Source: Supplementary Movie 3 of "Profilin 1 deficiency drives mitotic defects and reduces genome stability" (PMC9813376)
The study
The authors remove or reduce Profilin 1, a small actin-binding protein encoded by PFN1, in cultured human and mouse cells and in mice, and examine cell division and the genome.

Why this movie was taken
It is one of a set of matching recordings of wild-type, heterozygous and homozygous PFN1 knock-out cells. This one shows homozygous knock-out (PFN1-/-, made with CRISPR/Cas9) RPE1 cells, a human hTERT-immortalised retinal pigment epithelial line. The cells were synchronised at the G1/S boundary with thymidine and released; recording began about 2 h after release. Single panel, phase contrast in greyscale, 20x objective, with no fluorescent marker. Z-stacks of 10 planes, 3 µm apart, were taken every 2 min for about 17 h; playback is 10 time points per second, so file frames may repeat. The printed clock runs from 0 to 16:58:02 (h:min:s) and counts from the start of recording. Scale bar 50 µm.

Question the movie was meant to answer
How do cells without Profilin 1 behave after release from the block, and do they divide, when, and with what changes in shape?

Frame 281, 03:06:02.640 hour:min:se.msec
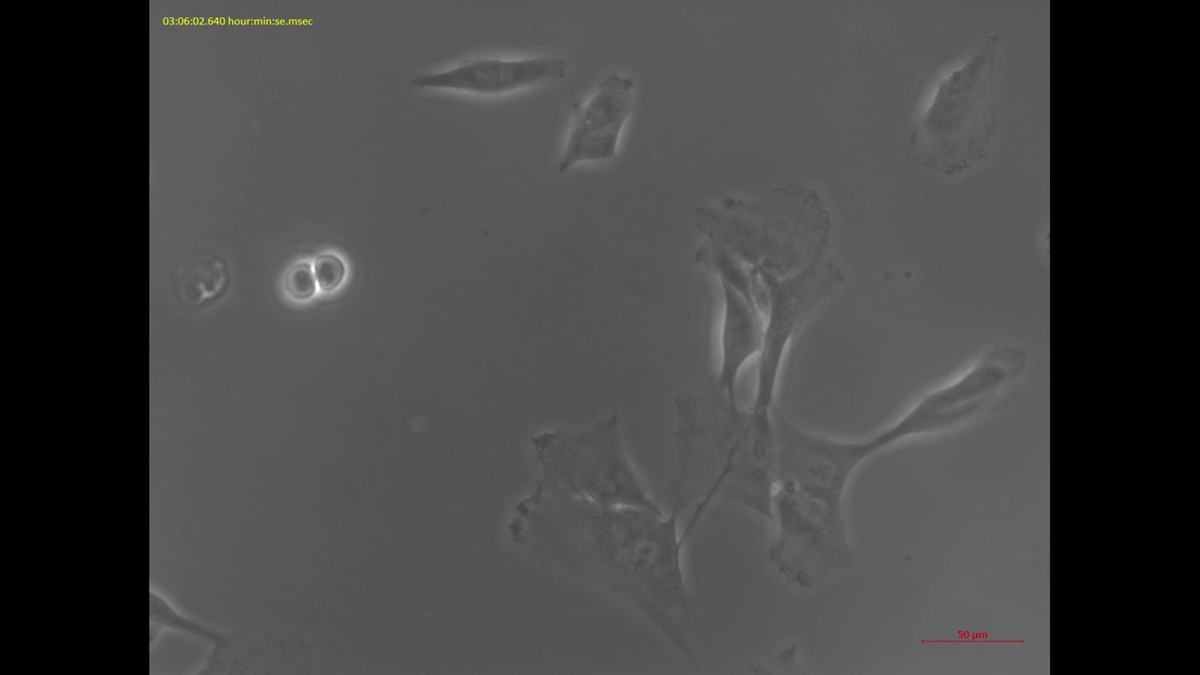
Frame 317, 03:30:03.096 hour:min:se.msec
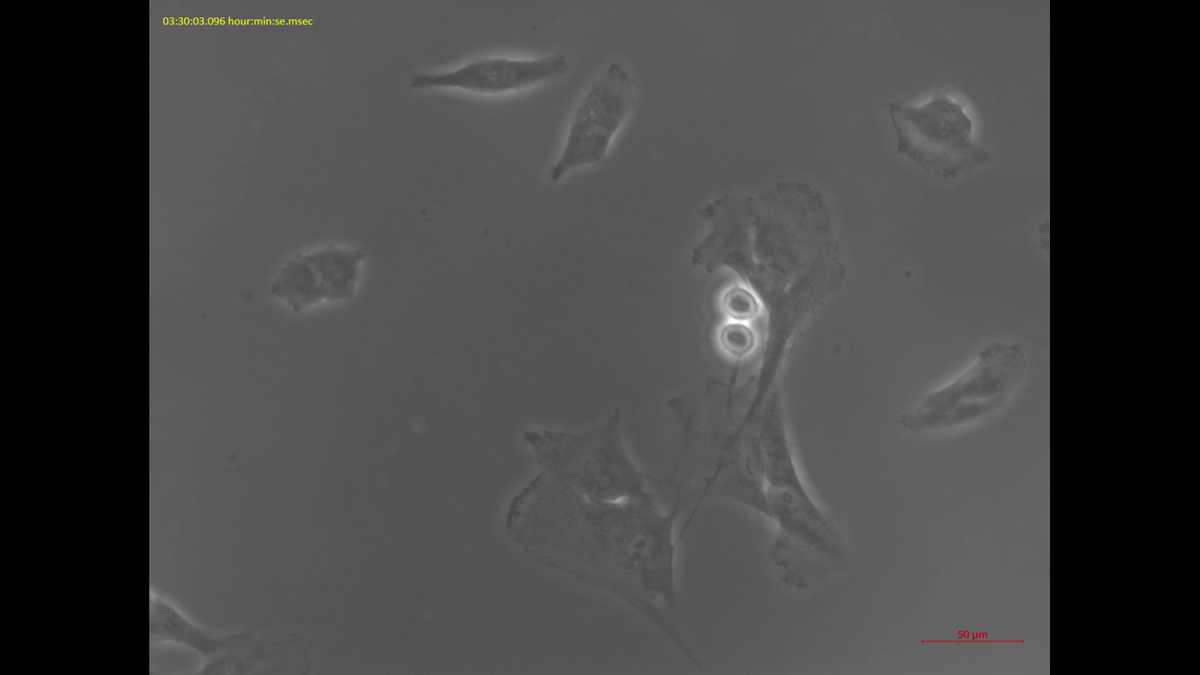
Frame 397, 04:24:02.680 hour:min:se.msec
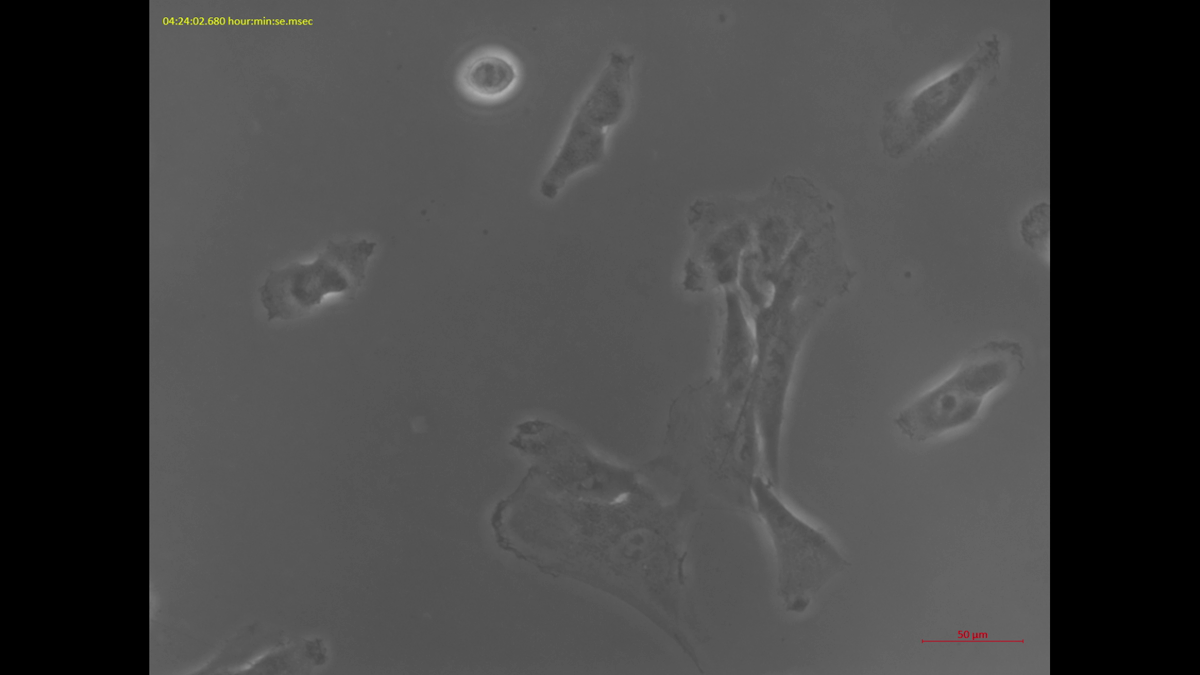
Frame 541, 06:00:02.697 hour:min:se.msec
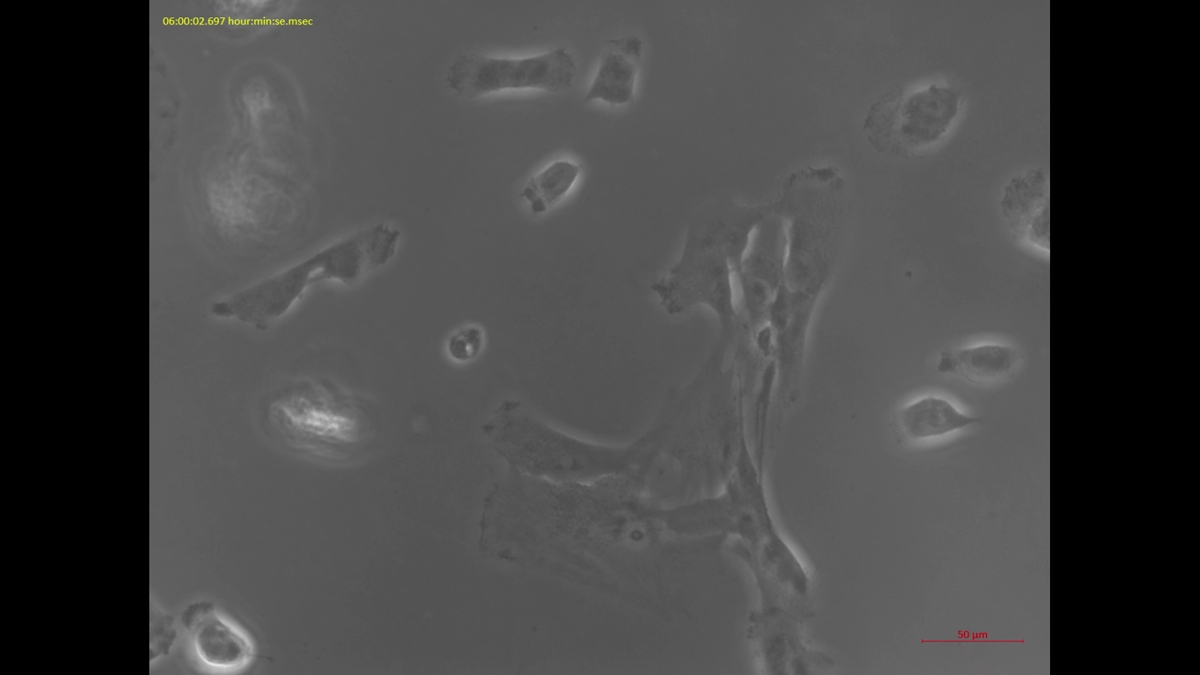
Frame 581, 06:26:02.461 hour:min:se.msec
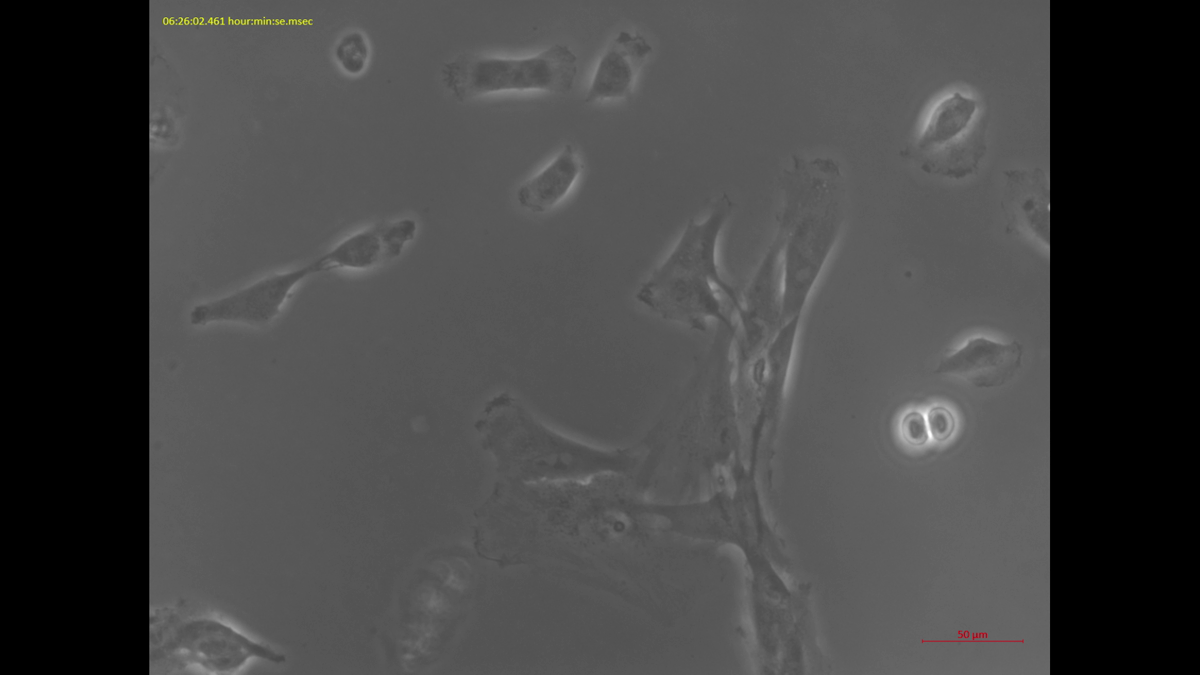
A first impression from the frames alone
Daughters without Profilin 1 stay joined for about 4-5 h, then part on a bridge stretched between outward-ruffling ends. Seen: rounding and furrowing are quick and daughters respread, but the waist later draws out to a thread. It is gone at about 6:50, 9:30 and, less surely, 10:22, with recoil of the facing ends. Established: Profilin feeds formin-built actin, and abscission normally needs ESCRT-III at the midbody. Inference: the weak step may lie after furrowing, with migration supplying the final separation, or bridge tension may itself be delaying abscission. Three pairs are few, one has an identity doubt, and release time in this medium needs wild-type cells at equally low density.

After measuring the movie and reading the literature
Profilin-lacking sister cells part late, by stretched threads
In one movie, all three timed pairs of sister cells lacking Profilin 1 stayed visibly attached for about 3.7 to 5 hours after pinching and then pulled apart on thin threads, later than the five control pairs that could be timed (about 1.3 to 2.2 hours), but nothing here shows when the final cut between them really happened.

What cannot be tested comes first: this movie has no marker of membrane or cytoplasmic separation, no equally sparse wild type and no rescue. Cause and mechanism are therefore open.

The observation holds in 3 of 3 named PFN1-/- pairs. Sisters furrow quickly and flatten into a shared outline; hours later a waist forms, ruffling ends move outward and threads are drawn out and vanish with recoil. Furrow to loss of the thread took 3 h 43, about 4 h 57 and about 3 h 53, so 3.7-5 h rather than 4-5 h. The right-hand identity doubt is mostly settled.

Controls do the same dance faster. Two sparse heterozygous pairs took about 1 h 48 and 1 h 20; three wild-type pairs about 1 h 50, 2 h 06 and 2 h 14. Three of three knock-outs exceed five of five timed controls. Against this, scoring was by eye and post hoc, the wild-type field is crowded and favours early-parting pairs, and two wild-type cells that may be sisters parted only at about 5 h. Finer tracking did not settle them. If they are sisters, the ranges overlap.

That abscission is the weak step is not shown. A bright gap appears before the thread in 3 of 3 pairs, and paired strands in 2. A fourth knock-out pair, with no division seen, piled into one body and then parted through the same sequence. It may be older sisters, or neighbours crawling apart. I favour late repolarisation of apposed sisters (about 50%), over true abscission delay (25%), sampling or density (12%) and a chromatin-bridge checkpoint (10%). Bridge tension fits poorly, since pairs are compact for most of the wait.

The source paper times rounding to cytokinesis; I found no sister-parting time in the parts searched. Its Supplementary Fig. 3a calls a knock-out cell failed from stills that end 3 h 18 after the furrow, before any of these three pairs parted. So some scored failures might be late separations; this is inference, and its tetraploidy data argue that some failures are real.

The kind of defect is known. A review reports Profilin-1-null chondrocytes with normal furrowing, abscission defects and weak traction; fibroblasts can part late by migration-driven rupture. What is left as new is small: late but successful parting in three human knock-out pairs. Sparse genotypes with CEP55, CHMP4B, photobleaching and a DNA label would decide it.

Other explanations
1. True abscission delay or failure, finished by traction rupture (first reader): about 25%. For: visible link up to 5 h in 3 of 3; Profilin-1-null chondrocytes have post-furrowing abscission defects; rupture by migration occurs in fibroblasts. Against: same sequence in 1 pair without a seen mitosis; gap and double strands. Not excluded. Its second form, tension itself delaying abscission, is under 5% (included): the pairs are compact, not stretched, for most of the wait.
2. Sampling, density or no genotype effect: about 12%. For: wild-type pair at about 5 h if sisters; unscorable crowded pairs; 3 versus 5 only. Against: 2 of 2 sparse heterozygous pairs part early in clear view.
3. Chromatin bridge holding the abscission checkpoint: about 10%. For: 120 of 616 PFN1-/- mitoses had anaphase bridges versus 31 of 911 WT; Movie 7 legend gives one bridge from 5:24 to 10:52. Against: about 1 in 5 mitoses makes 3 of 3 unlikely; no DNA label here.
4. Furrow regression to a binucleate, then splitting: about 3%. For: shared outline with two nuclei; Supplementary Fig. 3a shows a knock-out furrow followed by one body. Against: gap or waist returns between the nuclei in 3 of 3; drug-made binucleate fibroblasts move as single units.

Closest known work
Nearest opened: PMC9730121 (part), a review describing Bottcher et al. 2009: Profilin 1 deletion in chondrocytes spares furrow ingression but causes bridge instability, abscission defects, binucleation and weak, non-directional traction. Same: protein, spared furrow, late stage, traction. Differs: mouse chondrocytes, failure rather than late success. The original was not found by search and not read. The review also covers bridge tension delaying abscission in HeLa.
PMC5823655 (part): human BJ fibroblasts after suspension part by migration-driven rupture over up to 9 h, versus 2-3 h normally. Same: late parting by stretching. Differs: cause, cell type.
PMC9813376, source (part): same cells; mitotic duration, cytokinesis failure, bridges; no parting time found.
PMC10908825, PMC4855533, PMC8699595 (abstracts only): actin-dependent microtubule cut; chromatin-bridge checkpoint.
Left as new: late but successful visible parting in 3 PFN1-/- RPE1 pairs, with 2 heterozygous pairs early.

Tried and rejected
First mitosis detector gave no output; later detectors flagged many non-mitotic halos, so candidates were checked by eye. Width and length by segmentation broke up. Fluorescent movies too dim and crowded for bridge timing. Untimed: knock-out clump divisions, knock-out edge cell, several wild-type pairs. Wild-type pair cleaved at 0:00 re-tracked, identity still open. A further heterozygous rounding cell near 8:26-8:44 did not divide visibly. The knock-out pair parting at 5:20-5:24 was excluded because no birth was seen. Heterozygous movie decoded only to about 12.6 h.

